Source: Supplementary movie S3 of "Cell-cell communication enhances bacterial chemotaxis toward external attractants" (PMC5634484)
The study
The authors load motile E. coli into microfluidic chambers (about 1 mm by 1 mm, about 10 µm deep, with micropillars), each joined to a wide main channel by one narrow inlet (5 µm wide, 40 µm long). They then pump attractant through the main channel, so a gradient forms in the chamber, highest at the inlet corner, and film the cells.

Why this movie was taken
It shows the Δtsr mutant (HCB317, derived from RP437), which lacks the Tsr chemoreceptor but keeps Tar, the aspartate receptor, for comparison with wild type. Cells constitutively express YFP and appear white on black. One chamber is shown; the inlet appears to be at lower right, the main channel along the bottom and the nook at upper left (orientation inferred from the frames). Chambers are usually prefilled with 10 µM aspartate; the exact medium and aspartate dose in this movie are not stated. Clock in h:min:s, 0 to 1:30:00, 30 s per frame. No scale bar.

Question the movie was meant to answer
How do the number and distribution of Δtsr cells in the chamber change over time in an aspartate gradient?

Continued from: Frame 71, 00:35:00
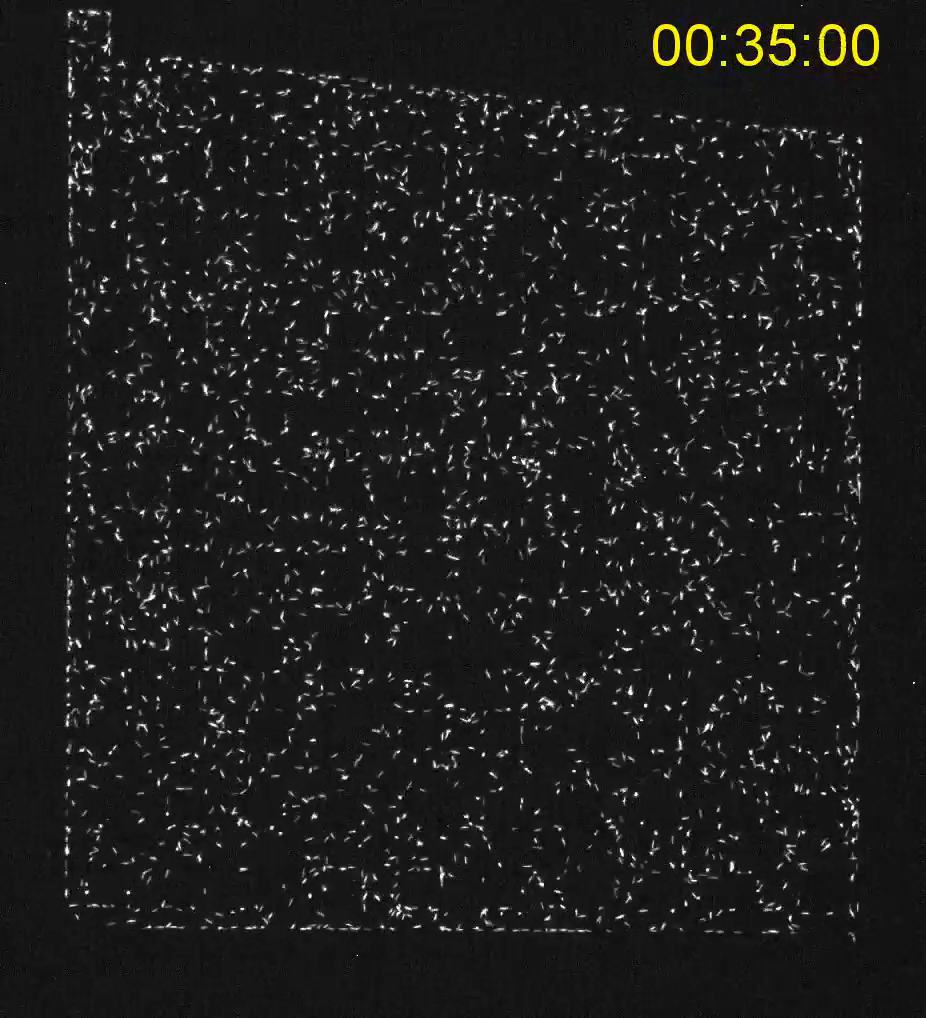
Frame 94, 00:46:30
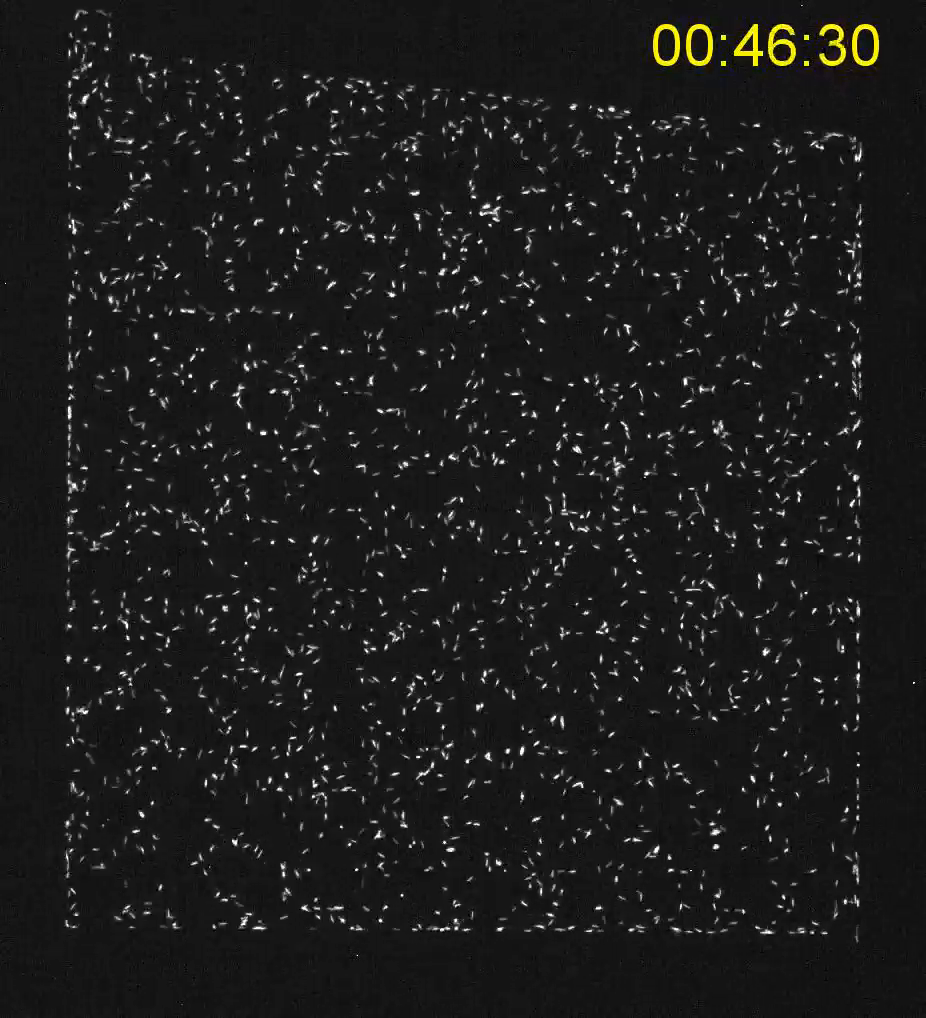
The Δtsr population has thinned further, to about 1,870 resolved cells from 2,160, and its cells still mix rather than gather toward the aspartate source. The decline is gradual rather than sudden. Losses are shared between the nook half and the inlet half; if anything the zone from about 0.1 to 0.5 mm from the inlet is slightly sparser than the rest, by several percent, as expected beside an exit. No excess builds at the inlet corner, so the nook side is not simply transferring cells there. Only a faint line of cells marks the inlet. A small cluster in the nook half appears only at the end of the interval, so it is probably another chance encounter.

Remaining cells are as bright and sharp as at the start, which makes YFP dimming or loss of focus a weak explanation. Exit through the inlet remains the best one. At bulk density, even one-way swimming near 20 µm/s through a 5 µm opening would, I estimate, remove only about 7% in this interval, and about 14% is lost. The mouth must therefore receive cells faster than the bulk density supplies them, through wall-following, Tar-guided drift or both.

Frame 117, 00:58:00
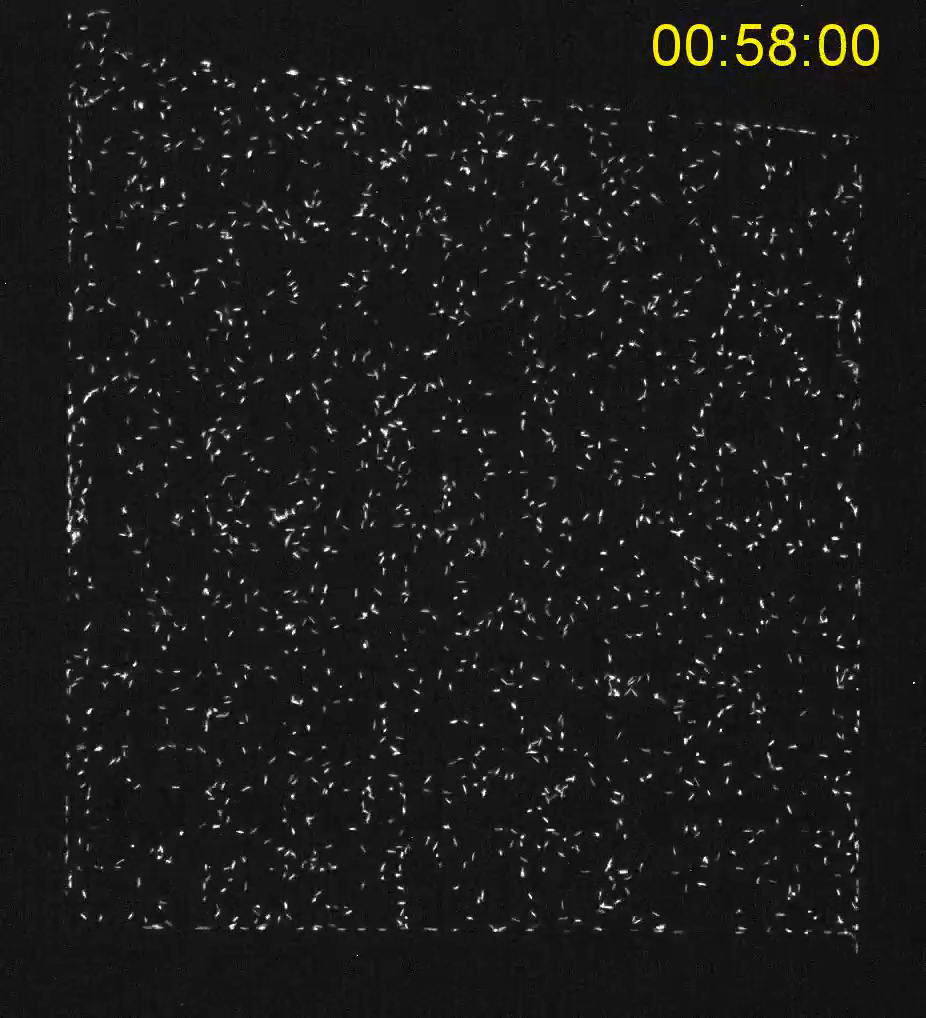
The Δtsr population continues to thin, from about 1,870 to 1,590 resolved cells, while the remaining cells stay motile and nearly evenly mixed. They still take new positions and orientations and gain no lasting excess at the inlet corner. Any cell division is therefore not keeping pace with loss. The mid-chamber line of cells along the wall opposite the inlet side is new at 58:00, so it is probably transient wall-following.

The inlet repeatedly holds a few cells, including a short line now, which keeps exit plausible without showing its direction. The flatness itself is informative. If random swimming alone fed the exit at this rate, I estimate the region near the inlet should be a few tens of percent sparser than the far side, yet it is only about 10% sparser. A weak drift toward the inlet, about half a micrometre per second a few hundred micrometres away, would close the gap. Tar is the likely guide, with help from walls: in other work, side walls strengthen E. coli drift up an aspartate gradient (PMC13078776).

From the stated geometry, I estimate that an hour of diffusion would bring the chamber only about a quarter of the way to the channel's aspartate level, with most of the drop inside the inlet and near its corner. Uptake would make the wider gradient harder to predict.

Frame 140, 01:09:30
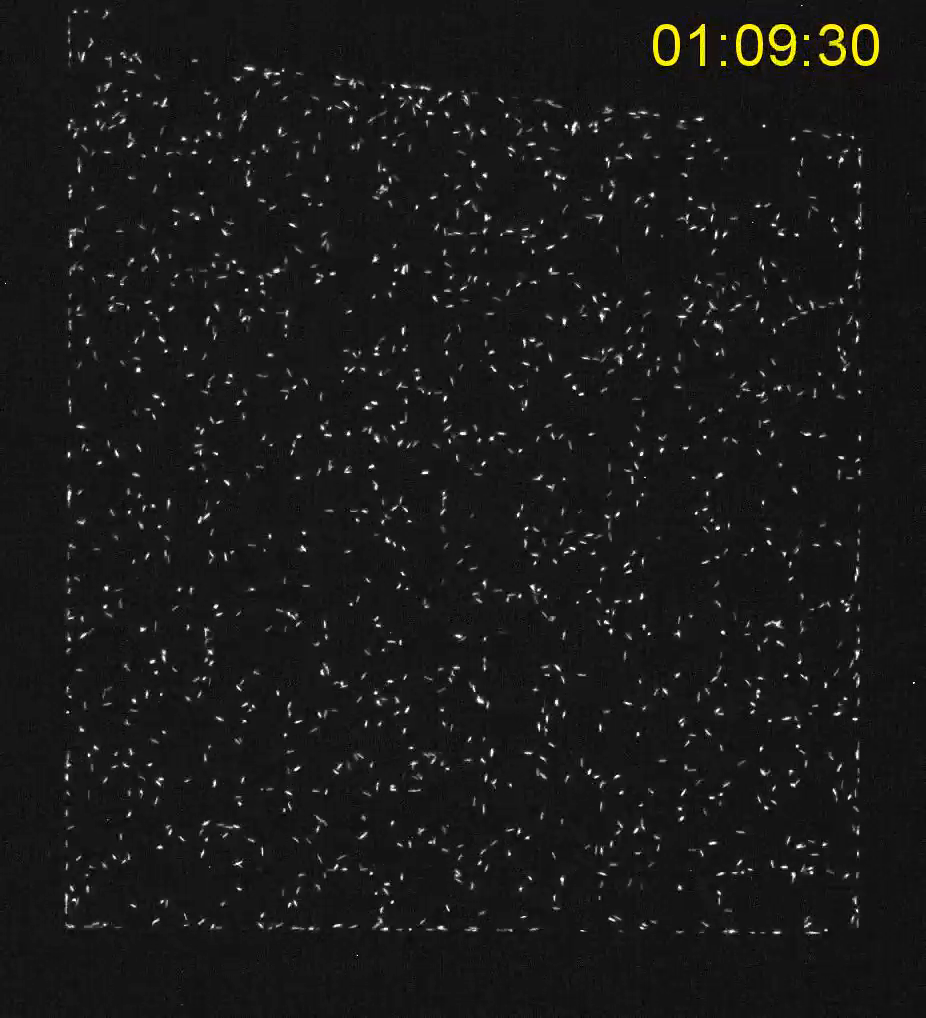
The Δtsr population keeps thinning, from about 1,590 to 1,335 resolved cells, while the remaining cells swim and mix, still without gathering toward the aspartate source. The loss is about 16% over this interval, gradual rather than sudden. Density stays roughly even, and the inlet corner gains no lasting excess. The line along the opposite wall had dispersed by 1:00:00, supporting transient wall-following. The nook loses cells in step with the rest of the chamber, so it neither attracts nor shelters them.

Continued reshuffling after more than an hour implies that most cells still maintain the proton motive force that drives their flagellar motors, so energy failure is an unlikely reason for the missing migration.

The inlet holds a short line at 1:07:30 but looks empty at 1:09:30, so traffic there remains intermittent. Because the inlet continues one side wall, wall-followers are probably funnelled into it, which could raise exit above my bulk-density estimate even without Tar guidance. Yet each cell's chance of leaving has risen to about 1.5% per minute, from about 1% around 20 min, whereas the share of cells on the walls has changed little. Stronger Tar guidance as aspartate enters could explain the rise, but without tracks this is a guess.

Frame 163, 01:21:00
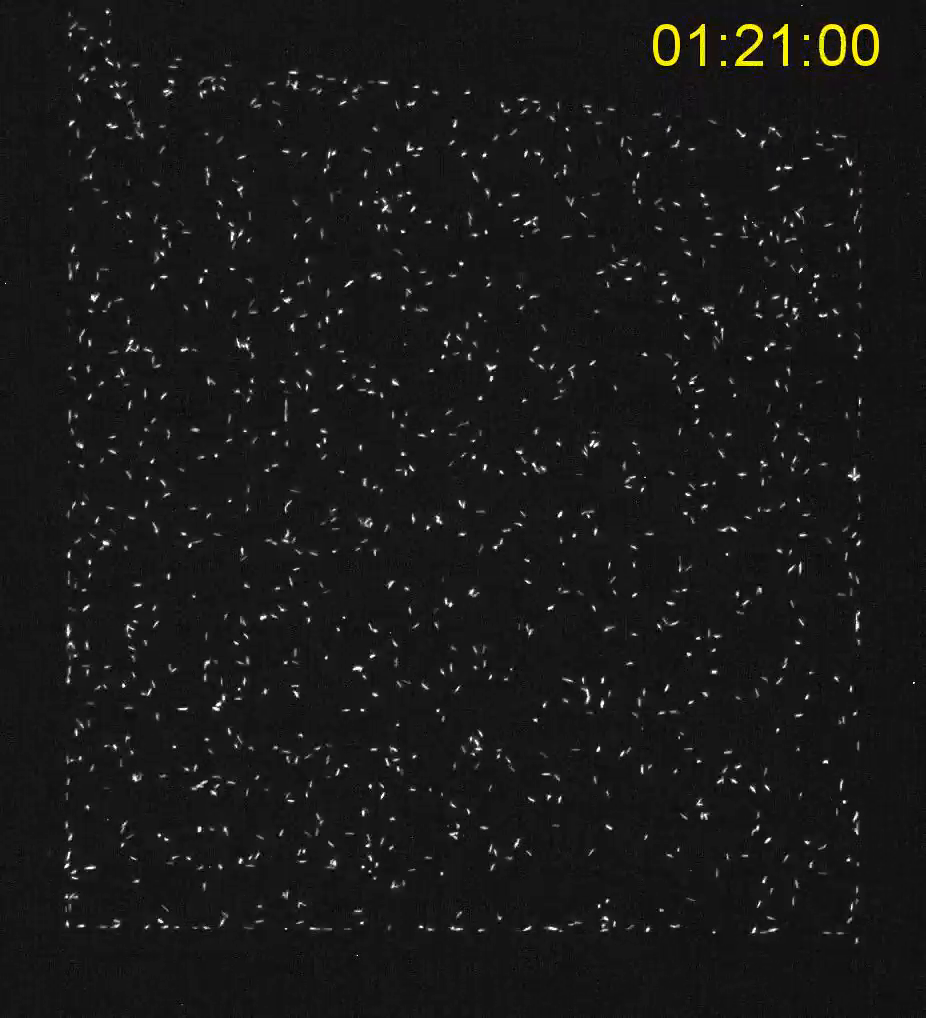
The Δtsr population is still thinning gradually while the remaining cells swim and mix, with no net gathering toward the aspartate source. Resolved cells fall from about 1,335 to 1,105, or 17%, in both the nook half and the inlet half, and they take new positions throughout. This fits slow loss from a well-mixed population: cells leaving by the inlet are replaced from the whole chamber before a large gap can form.

One to three cells appear intermittently in the inlet between 1:11:30 and 1:15:00, but only about one sits at its mouth by 1:21:00, so it gains no lasting queue and exit direction remains unresolved.

Several cells now lie in and beside the nook, but its share of the population does not grow. Wild-type cells behave differently in a companion movie from this study: they first crowd into and around the nook, away from the inlet, within 5 to 10 min. In other work E. coli gather by chemotaxis to AI-2, a signal they release themselves, and need Tsr to do so (PMC5056481). Losing Tsr probably removes a similar pull here, although this movie alone cannot show it.

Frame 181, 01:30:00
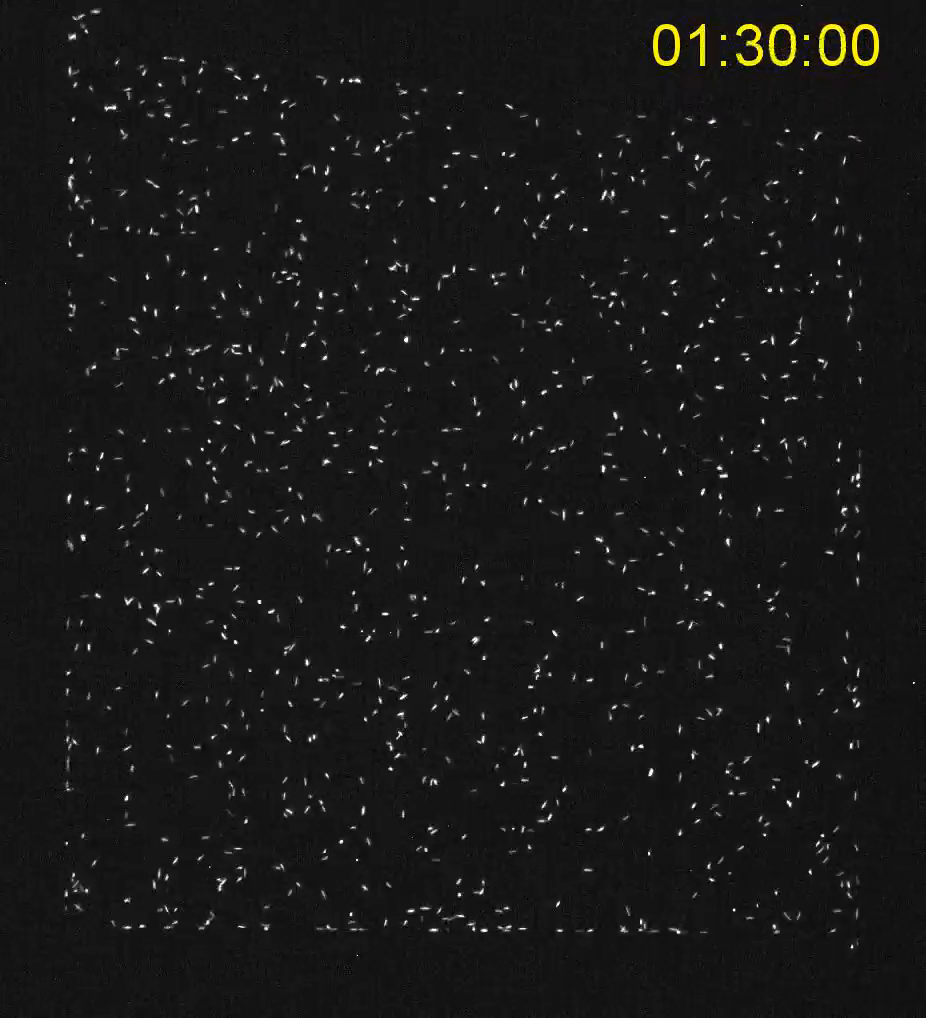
The Δtsr cells end the movie still swimming, evenly mixed and fewer, having never gathered visibly toward the aspartate source. Between 1:21:00 and 1:30:00 the rods keep taking new positions, and resolved cells fall from about 1,105 to 980, well beyond the variation of about 20 between neighbouring frames. A handful of cells sits in the nook and one or two at the inlet, neither a lasting build-up.

Over 90 min, about 2,900 cells have fallen to a third of that. My generous one-way estimate for exit at bulk density gives only about 40–45% loss in that time, against some 66% measured, and the surviving cells have neither dimmed nor blurred. Cells are therefore probably being funnelled along the wall or guided by Tar toward the mouth, provided the missing cells left by the inlet.

An even profile therefore does not show that Tar is inactive. Exit at this rate with so little depletion near the inlet suggests a weak inward drift. In the study's wild-type movie about nine-tenths of the cells are gone by 22:30, when this mutant still kept about 85%. Losing Tsr therefore goes with slow, unfocused exit rather than none; Δtsr cells without aspartate would show how much of that exit Tar drives.

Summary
*E. coli* chemotaxis biases run-and-tumble swimming. In Δtsr cells, aspartate bound by Tar should suppress CheA activity and lengthen runs toward the inlet, with methylation providing adaptation. At 0:00 about 2,800 resolvable cells fill the chamber almost evenly and line its walls, with a small crowd at the inlet left from loading and the main channel packed. Flow clears the channel by about 1:00 and the crowd spreads out. Numbers stay near 2,900 through 6:00, then fall steadily: about 2,740 at 12:00, 2,460 at 23:30, 1,590 at 58:00 and 980 at 1:30:00. Throughout, density stays nearly even, the inlet holds only intermittent short lines of cells, and local clusters disperse. Slow exit through the inlet probably explains the pattern, though single exits are not resolved. The region near the inlet is only about 10% sparser than the far side, less than random swimming alone should leave beside such an exit. Weak Tar-guided drift, helped by walls, therefore probably delivers cells to the mouth.

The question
The number of Δtsr cells falls by about two-thirds in 90 min, at roughly 20 to 25 cells per minute after a quiet first 6 min, while their distribution stays nearly even, with no lasting gathering at the inlet or nook. Compare 0:03:00, 0:23:30, 0:58:00 and 1:30:00. Counts miss overlapping cells early, so the true fall may be slightly larger; surviving cells do not dim or blur, so the fall is not an imaging effect. Wild-type cells in the study's companion movie crowd toward the inlet by 2:30, and four-fifths have gone by 10:30, when this mutant has lost about 5%. Tsr is therefore probably needed for fast, collective exit, if the doses are comparable. Thirty-second sampling cannot show tumbles or exit direction, and aspartate is not imaged. Separating Tar's share from wall-following needs Δtsr cells without aspartate.

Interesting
1. Each cell's chance of leaving rises, from almost none in the first 6 min to about 1% per minute near 20 min and 1.5% per minute after an hour. Exit by random leakage would give a constant chance, so guidance near the mouth may strengthen as aspartate enters. Confidence is low to moderate, because overlap hides some early loss. Repeating the counts without aspartate, and with Tar deleted too, would test this.

2. Wall cells are not lost faster than the others: they are about 7% of resolved cells early and 9% at the end. If half those on the side wall that runs into the inlet swim toward it at a typical 20 µm/s, they could supply most of the early loss but only part of the later loss (low confidence). In other work, side walls strengthen E. coli drift up aspartate (PMC13078776). High-speed tracking, or moving the inlet away from the side wall, would test it.

3. Wild-type cells in another companion movie first crowd near the nook, away from the inlet, and later at the inlet; Δtsr cells do neither. That fits a self-released attractant sensed through Tsr, as in AI-2 autoaggregation (PMC5056481), but the signal here is not identified. In that movie total fluorescence also rises by about a third in 70 min, so growth may be possible in these chambers and could hide some exit here. Closing the inlet and tracking single cells would tell.

